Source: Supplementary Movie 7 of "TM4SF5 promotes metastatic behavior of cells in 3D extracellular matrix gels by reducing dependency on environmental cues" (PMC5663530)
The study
The authors embed human cancer cells in three-dimensional extracellular matrix gels and ask how the membrane protein TM4SF5 affects their behaviour. They compare SNU449 hepatocellular carcinoma cells carrying a control retrovirus (SNU449Cp, lacking TM4SF5) with SNU449 cells made to express TM4SF5 (SNU449Tp).

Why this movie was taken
It is the control half of a pair. A SNU449Cp spheroid, made in a hanging drop, is embedded in collagen I gel (2.5 mg/ml in the methods) and filmed at 37°C, 5% CO2. Single panel, greyscale transmitted light (DIC according to the methods), with no fluorescent marker. Stated interval 30 min per frame for 30 h; the printed clock runs from 00:00 to 001:06:00, read as 1 day 6 h. Some frames in the file are repeats. Scale bar 100 µm.

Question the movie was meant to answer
How do the size, outline and edge of the spheroid behave over 30 h in collagen I, and do cells leave it?

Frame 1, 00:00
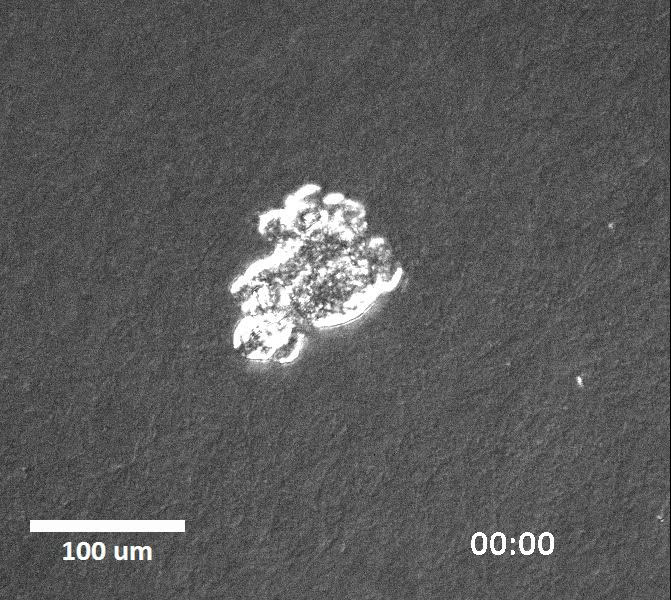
The system is a small cluster of hepatocellular carcinoma cells, probably the TM4SF5-lacking SNU449Cp control, held together by cell-cell adhesion and surrounded by a collagen I gel. In such cultures, cadherin junctions and cortical actomyosin tension generally pull a cluster toward a compact, rounded form, while edge cells can bind collagen fibres through integrins, pull on them, and extend protrusions. Whether cells leave depends on the balance between cohesion and this traction, and on whether they can squeeze through the matrix or degrade it with proteases. TM4SF5 is a four-pass membrane protein known from other work to associate with integrins and growth-factor receptors, so the control shows what these cells do without it.

At the start the cluster is cohesive but not yet a smooth sphere. It is roughly 110 µm across and lobed, with a rounded lobe joined by a narrow neck at one end, knobbly, apparently rounded cells at the opposite end, and one long smooth flank. This suggests incomplete compaction in the hanging drop, or distortion during embedding. No invasive protrusions are evident and no cells lie in the surrounding gel, so invasion has not visibly begun. Strong refraction from the thick, granular cell mass hides individual junctions, and cell viability cannot be judged.

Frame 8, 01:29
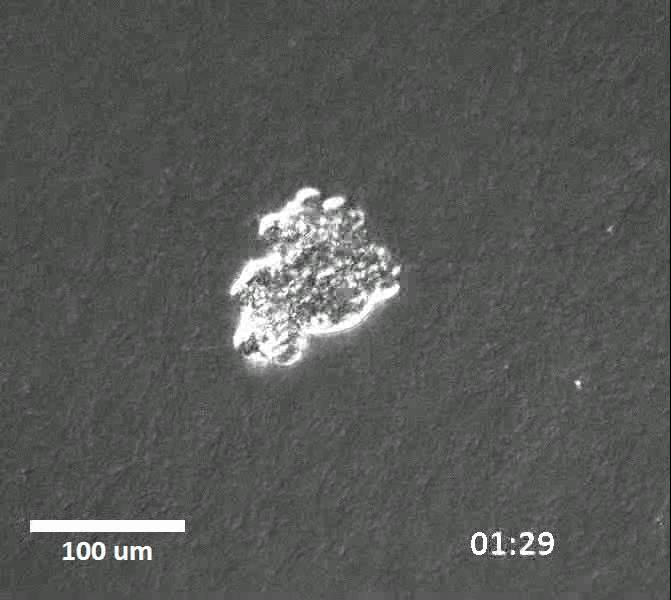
The cluster is smoothing its outline, mainly by drawing the separate lobe into the main mass. The narrow neck beside that lobe has largely filled in over 90 min, leaving a shallower notch, while the knob on the adjoining side has flattened and the hooked tip of the smooth flank has lost its upturn. The change is gradual and already under way by 00:29. Cells probably extend their cadherin contacts across the cleft, while cortical actomyosin tension reduces exposed surface, much as two cell aggregates fuse. Cell spreading or a small focus change could contribute to the altered edges.

Overall length has barely changed, so this is local rounding rather than clear shrinkage of the whole spheroid. The knobbly cells at the far end remain distinct, so compaction is uneven. No cell has left, and no definite protrusion enters the collagen; cohesion is so far outweighing any outward traction.

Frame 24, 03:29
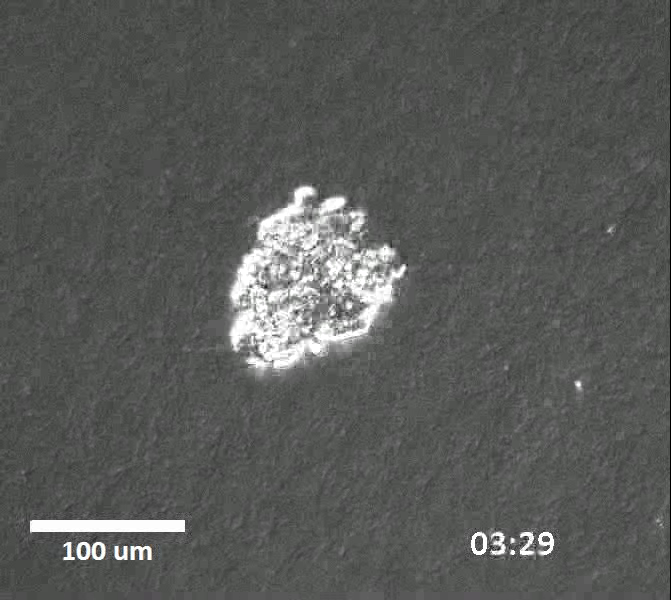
The cluster keeps consolidating by closing its clefts: cells are filling the concave parts of the outline rather than drawing the whole mass inward. The notch between the rounded lobe and the smooth flank becomes shallow by 02:29 and is nearly gone by 03:29. A second cleft, on the opposite side below the knobbly end, fills mostly after 02:29, leaving a continuous convex edge. Length and width remain about 110 µm, so there is still no clear shrinkage. Cells probably rearrange and enlarge their mutual contacts under cortical tension, although cells spreading into the gaps would give the same outline.

Rounding is not uniform. Two small rounded cells still sit on the knobbly end, one now standing out more, perhaps weakly attached, blebbing or unhealthy. A short point persists at the end of the smooth flank, only a few micrometres long and changing shape; it could be a brief protrusion, but it does not advance into the collagen. No cell has left.

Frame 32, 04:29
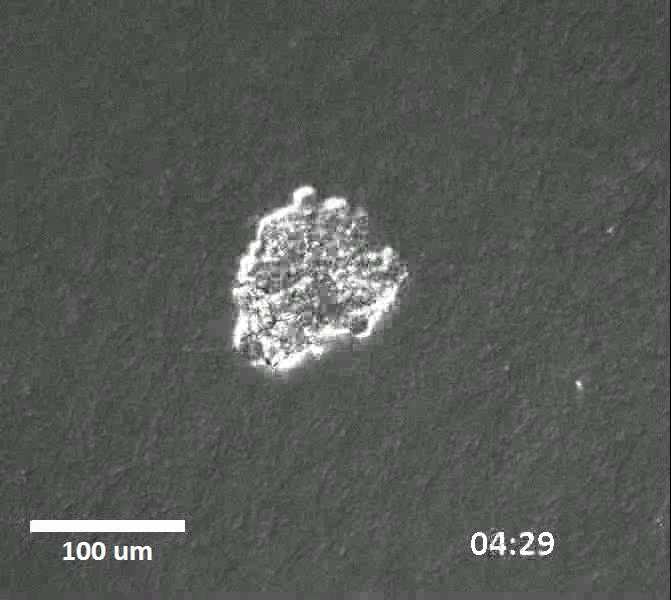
The cluster has slowed its reshaping and is now mostly evening out its boundary. Over the hour, cells along the lobe side form a straighter, more continuous edge, drawing in by only a few micrometres, while the whole mass stays a little under 120 µm long. The surface is probably still minimising its exposed area through cell-cell adhesion and cortical tension, with the larger fusion steps largely over. Concavities persist beside the knobbly end and along the lower flank, so rounding is incomplete.

The interior becomes progressively less refractile. Tighter cell contacts, with fewer fluid-filled gaps to scatter light, could cause this, but a focus shift or video compression could too, so it is weak evidence for compaction.

The short point at the end of the flank is fainter and now continues the line of the edge, without advancing into the collagen, which argues against a growing invasive protrusion. The two rounded cells on the knobbly end remain attached, and no cell has left.

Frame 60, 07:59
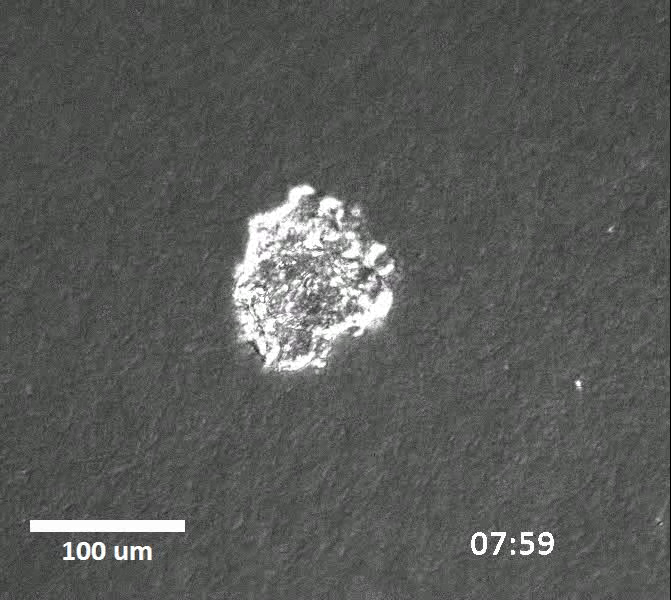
The cluster is still pulling in its projections, but its edge is becoming more uneven, with individual cells rounding up. The point at the end of the smooth flank withdraws, mostly after 06:29, leaving a blunt corner, and the opposite lower corner is also trimmed. Width falls by roughly 5 to 8 µm, but length and projected area do not fall, so the mass is rounding rather than contracting as a whole. The withdrawal argues against the point being an invasive protrusion. The surrounding collagen has meanwhile crept about 0.7 µm toward the cluster since the first hour, more so close to it, so the cells probably grip the gel and pull on it, though weakly.

Between the knobbly end and that blunt corner, several rounded cells become distinct from about 06:29 and bulge outward by 07:59. They may be poorly integrated cells with weak junctions, blebbing or dying cells, or cells rounding for division; no division is seen. The lower notch stays open and looks sharper, so cohesion is not smoothing every side. A small corner on the lobe side appears by 05:59 but does not extend. No cell has left.

Granular texture is clear again inside the mass, so its earlier fading was poor evidence for compaction and probably reflected compression.

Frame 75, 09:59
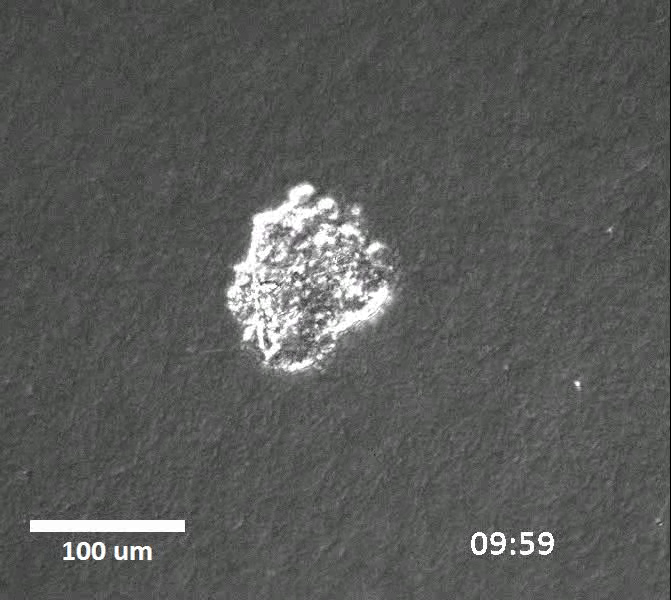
The cluster is redistributing cells along its edge: it is tightening on one side and loosening on the other, with no net shrinkage. Below the blunt corner, the lower notch flattens, mostly between 08:29 and 08:59, into a nearly straight flank, so the earlier suggestion that cohesion was failing to smooth this side no longer holds. The rounded cells above that corner become less prominent and the gap beside them fills, probably as they settle into their neighbours. A shift in focus could exaggerate this.

On the opposite side, small rounded bodies bulge about 5 µm outward beyond a refractile ridge that sharpens from 08:59. They could be weakly joined cells, blebs or debris shed from dying cells; all remain attached.

The collagen next to the cluster keeps moving inward, reaching about 1 µm since the first hour. The cells are therefore probably still loading the gel through integrins and actomyosin, while sending nothing into it. A faint straight line meeting the lower part of the lobe side has lain there since the first hour, so it is a feature of the gel and shows neither a newly tensed fibre nor a protrusion. No cell has left.

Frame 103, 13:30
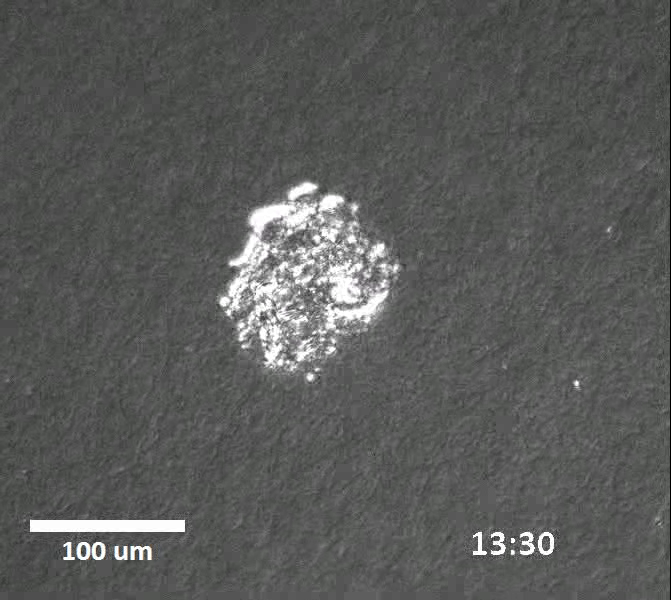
The cluster's boundary is loosening: its margin is breaking into small rounded bodies while the main mass stays together. At the end opposite the knobbly cells, a body appears just outside the edge by 10:59, then becomes rounder and more distinct by 13:30. More bodies bulge past the flattened lower flank, mostly after 11:59, and the formerly continuous rim at that end becomes granular.

The body is only about 6 µm wide, probably too small for a whole carcinoma cell. Blebs or fragments from dying cells are therefore more likely than an invading cell, although viability remains unknown and a thin attachment could be hidden.

On the lobe side, a short point is clear by 10:59 and reaches about 7 µm, perhaps a brief protrusion or a lifted cell margin. The inward creep of the collagen levels off at about 1.3 µm by 11:59, so the cells' net pull on the gel has stopped growing. Width is slightly greater (about 110 to 116 µm), so the cells are not drawing the mass together. No whole cell has clearly entered the gel.

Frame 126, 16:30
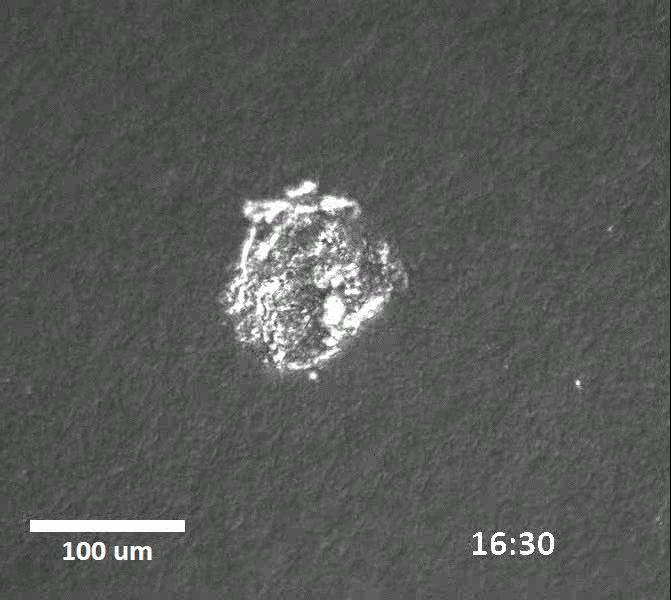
The cluster is re-sealing part of its boundary, so the loosening described at 13:30 was neither general nor progressive. Along the lower flank, below the blunt corner, cells replace the granular margin with a continuous refractile rim, mostly by 14:59, that spreads toward the end opposite the knobbly cells. Cells there probably align and flatten under shared cortical tension, though focus could sharpen the rim. On the lobe side, the short point is withdrawn, leaving a straight edge and favouring a transient protrusion or lifted margin over invasion.

The knobbly end changes character: by 14:59 its rounded cells have become flat bars lying along the edge, probably by spreading over their neighbours, while the outermost body stands apart across a narrow gap. A corner there flares slightly outward, and beside the blunt corner a dim, thin margin bulges about 5 µm, perhaps a spreading cell or bleb. The small detached-looking body stays in place, which does not suggest migration. Behind the new rim, a rounded, cell-sized body becomes distinct; no division is seen.

Neither length nor width falls, and the surrounding collagen is drawn in no further: the cluster is remodelling its surface without shrinking. No whole cell has entered the collagen.

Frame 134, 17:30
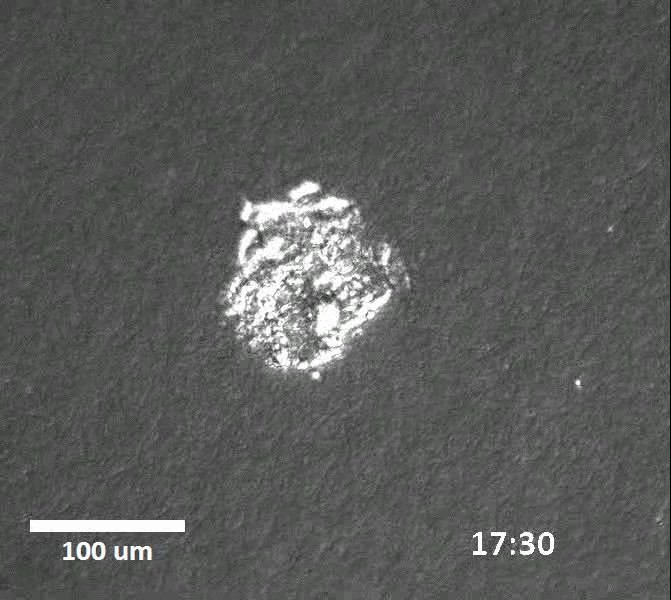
Cells on the lobe side are pulling apart locally, while the cluster as a whole stays cohesive. The straight edge just below the flared corner shortens and thickens into a curved, cell-sized body, already under way by 17:00, and small indentations open above and below it. An edge cell has probably contracted or rounded up as its shared tension with its neighbours slackened; a cell turning on edge or a focus change could look similar. The straight edge left when the earlier point withdrew was therefore not a stable seal.

Cells along the lower flank keep their continuous rim, so that re-sealing has lasted. The rounded body behind it shifts about 5 µm toward the end opposite the knobbly cells without dividing, which could reflect slow rearrangement. The dim margin beside the blunt corner persists but does not advance.

The cluster remains about 120 µm long and wide, and no cell has entered the collagen: edge remodelling continues without shrinkage or invasion.

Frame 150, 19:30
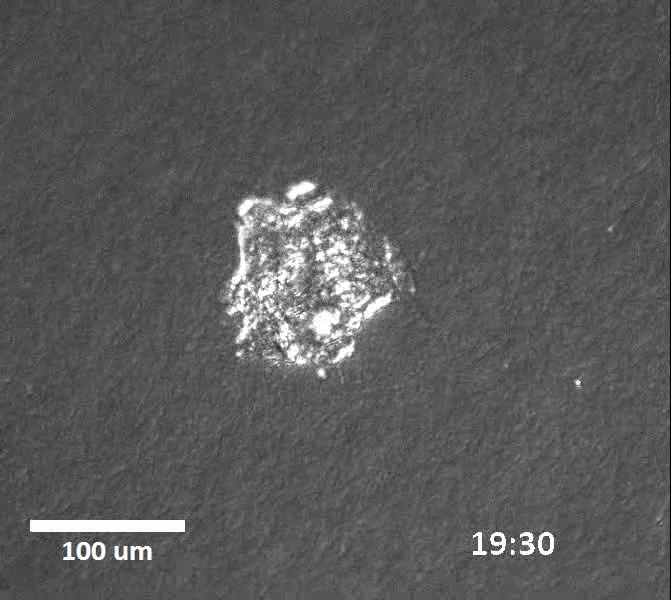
The cluster's edge cells are again exchanging tight and loose stretches of boundary without changing overall size. On the lobe side, the curved body reconnects with the flared corner between 18:00 and 18:30, then thins into a straight, continuous edge by 19:30. The slackening reported at 17:30 was therefore transient; the cell probably re-spread along its neighbours and regained shared tension, although turning back flat would look similar.

The lower flank does the reverse. Its rim, which I had described as a lasting seal, thins by 19:00 and by 19:30 is split by a notch, with a rounded segment left near the end opposite the knobbly cells. Local junction loosening or unequal contraction could open it; a focus shift could exaggerate it. Nearby, the lobe-side outline becomes squarer.

The cell-sized body behind the rim becomes rounder without dividing. The cluster stays about 120 µm across, and no cell has entered the collagen, so these rearrangements have produced neither compaction nor invasion.

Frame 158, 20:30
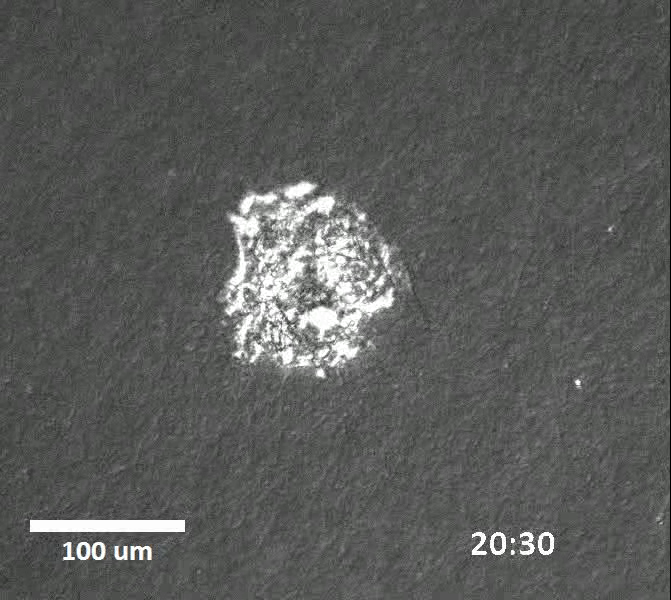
The cluster's edge cells are rearranging on several sides at once, but the mass remains cohesive. At the knobbly end, the isolated outer body and flared corner draw together, narrowing the gap between them and probably re-establishing contact. Just below, a short point appears on the lobe side by 20:00 and persists, perhaps a brief protrusion or an edge cell rounding up.

On the lower flank, the smooth rim shortens and granular material partly fills the notch, so the opening at 19:30 was not the start of separation. The rounded body behind it broadens and becomes irregular by 20:00. No daughter cells can be resolved; re-spreading, blebbing or an overlapping cell could explain it.

The indented shoulder between the knobbly end and the blunt corner fills by 20:00 to a nearly straight margin, and a thin line continues that margin tangentially past the corner into the collagen, much clearer than at 19:30. Cells may have spread across the indentation along a tensed fibre, or the line may be a fine protrusion; no cell body follows it. The projected outline widens by about 5 µm, partly perhaps because focus is sharper. No invasion is visible.

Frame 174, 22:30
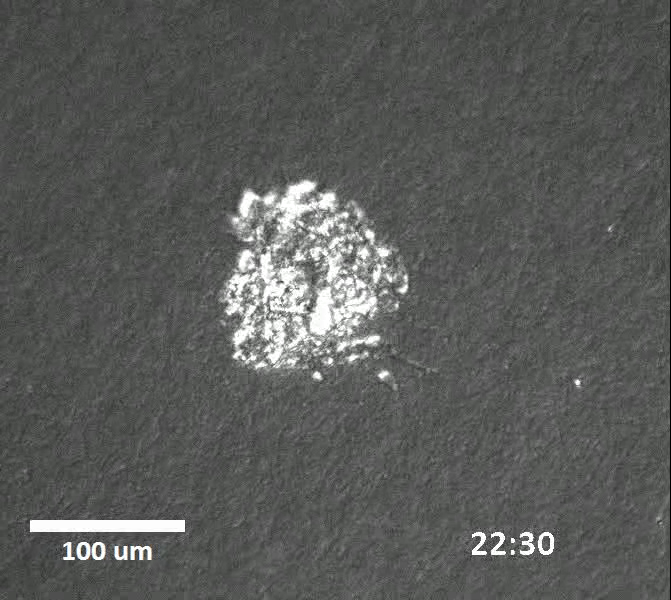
The cluster's edge cells now appear to be probing the matrix, the first sustained outward extension in this movie. From the lower flank, near the end opposite the knobbly cells, a thin process appears by 21:00 and its tip advances roughly 25 to 30 µm by 22:30. At its base, bright bodies line up in the same direction, as if cells are elongating along collagen. Probably actin-driven extension and integrin adhesion advance it, although progressive tensing of a fibre could look similar. Beside it, a small body appears by 21:30, brightens and gains a short outward tail by 22:30; it could be part of a protrusion partly out of focus, or a fragment.

The line beside the blunt corner is gone by 21:30, which argues against a lasting protrusion there, while rounded cells bulge outward in its place. On the lobe side, the straight edge breaks up and a notch opens after 22:00, so local cohesion is weakening again. The rounded interior body elongates without visible division. The main mass remains together, and no whole cell has clearly left.

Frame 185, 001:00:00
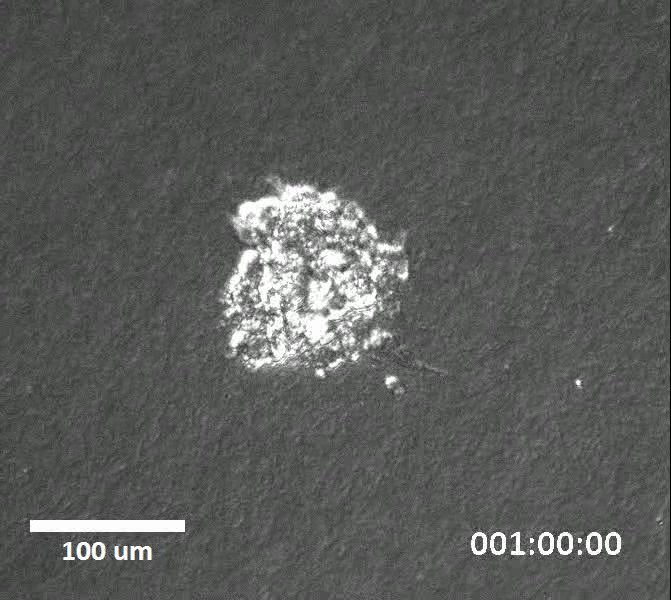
The cluster's edge cells are now extending processes at several places, so probing of the matrix is no longer confined to the lower flank. There, the first process stalls with a bright spot at its tip at 23:00 and 23:30, then advances roughly 8 µm by 24:00. By then it is thicker, and a dim, granular wedge spreads from its base. This favours a cell protrusion over a tensed fibre alone; an actin-rich process probably holds collagen through integrins while cytoplasm flows in behind it. Fine projections also appear at the knobbly end by 23:30 and beside the blunt corner by 24:00, both still short.

The small body beside the first process moves about 5 µm outward, and a second rounded body replaces its tail by 24:00. Blebbing or a fragment carried by the matrix remains as likely as cell migration.

Cohesion persists elsewhere: cells at the knobbly end close the gap between them, although the lobe-side notch remains. The main mass stays near 120 µm, and no whole cell has clearly left.

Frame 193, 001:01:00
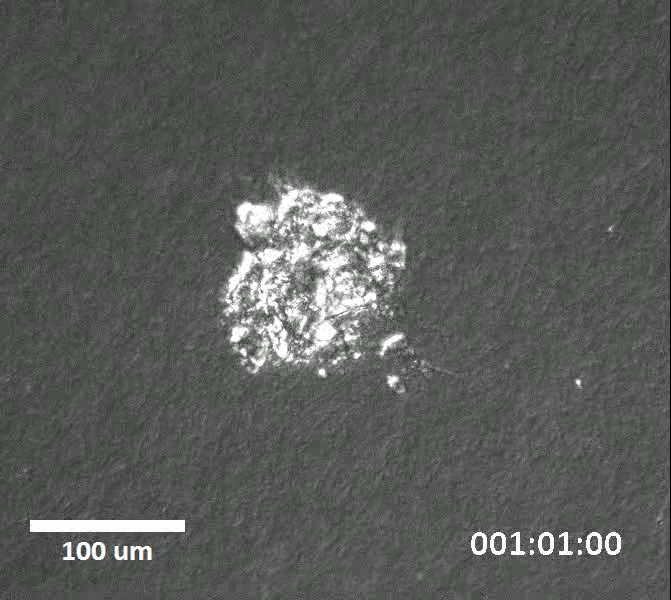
A cell at the base of the lower-flank process now appears to be pulling away from the cluster, the first good candidate for escape. By 24:30 its body shows as a bright crescent about 15 µm across, with a dim gap between it and the main mass, and the process ahead of it has advanced roughly 8 to 9 µm. By 25:00 the crescent has shifted about 4 to 5 µm outward and become oblique, but the process gains no more length and its inner part breaks into granules. Probably the leading process grips collagen through integrins and actomyosin draws the body forward as junctions behind it loosen; the granules could mean that the process is beading or starting to retract. The neighbouring edge also recedes, which helps open the gap, and a thin, out-of-focus connection cannot be excluded.

On the lobe side near the knobbly end, a corner cell or pair rounds up and a cleft opens beside it, so the contact reported at 24:00 was temporary. Fine projections at the knobbly end persist and spread slightly. The small body beside the process barely moves, unlike an actively migrating cell. The remaining mass stays near 120 µm across.

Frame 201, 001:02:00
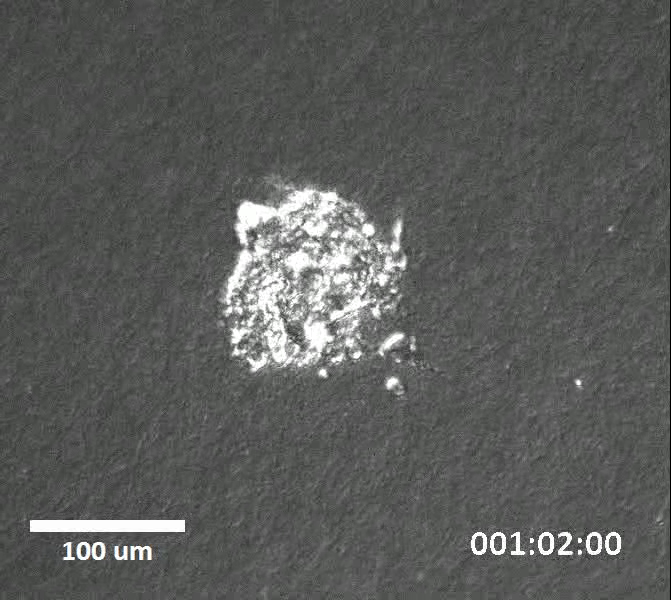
The cluster's edge cells are shifting their protrusive activity: the leading process on the lower flank withdraws while another lengthens beside the blunt corner. The lower process loses its thin tip by 25:30, leaving a short granular stub, and by 26:00 its visible reach has dropped by roughly 10 µm. Its collagen adhesions probably released and actomyosin pulled it back, although a thin tip drifting out of focus would look similar. The crescent-shaped body behind it stays put, with a small bright body now on its far side; the gap to the main mass persists. Escape has therefore stalled, and the crescent may be only one edge of a rounding or blebbing cell.

Beside the blunt corner, the short projection brightens and extends to roughly 25 µm, suggesting cytoplasm is filling it. On the lobe side, the rounded corner cell becomes angular and bridges toward both neighbours, narrowing the cleft, so contact there is re-forming. The main mass stays near 120 µm.

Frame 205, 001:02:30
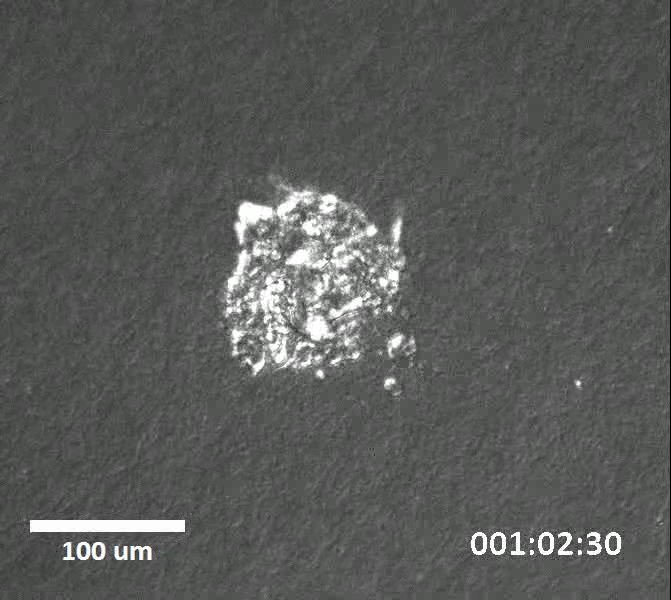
The cell beyond the lower flank is rounding up outside the cluster, and its leading process has almost completely withdrawn. In 30 min the crescent and the small bright body on its far side become opposite rims of one rounded body about 18 µm across, supporting the earlier suspicion that the crescent was only one edge of a cell. The side facing the cluster draws outward by roughly 5 µm while the far side stays put, so the gap widens to about 15 µm. This looks like rear release and cortical contraction rather than forward migration. A single cell has probably separated, though an out-of-focus tether remains possible. Rounding could mean lost collagen adhesion, entry into mitosis or early death; no division or fragmentation is seen.

Beside the blunt corner, the process keeps its length, so it is stable rather than still advancing. The angular lobe-side cell stays joined to its neighbours, and the main mass keeps its size.

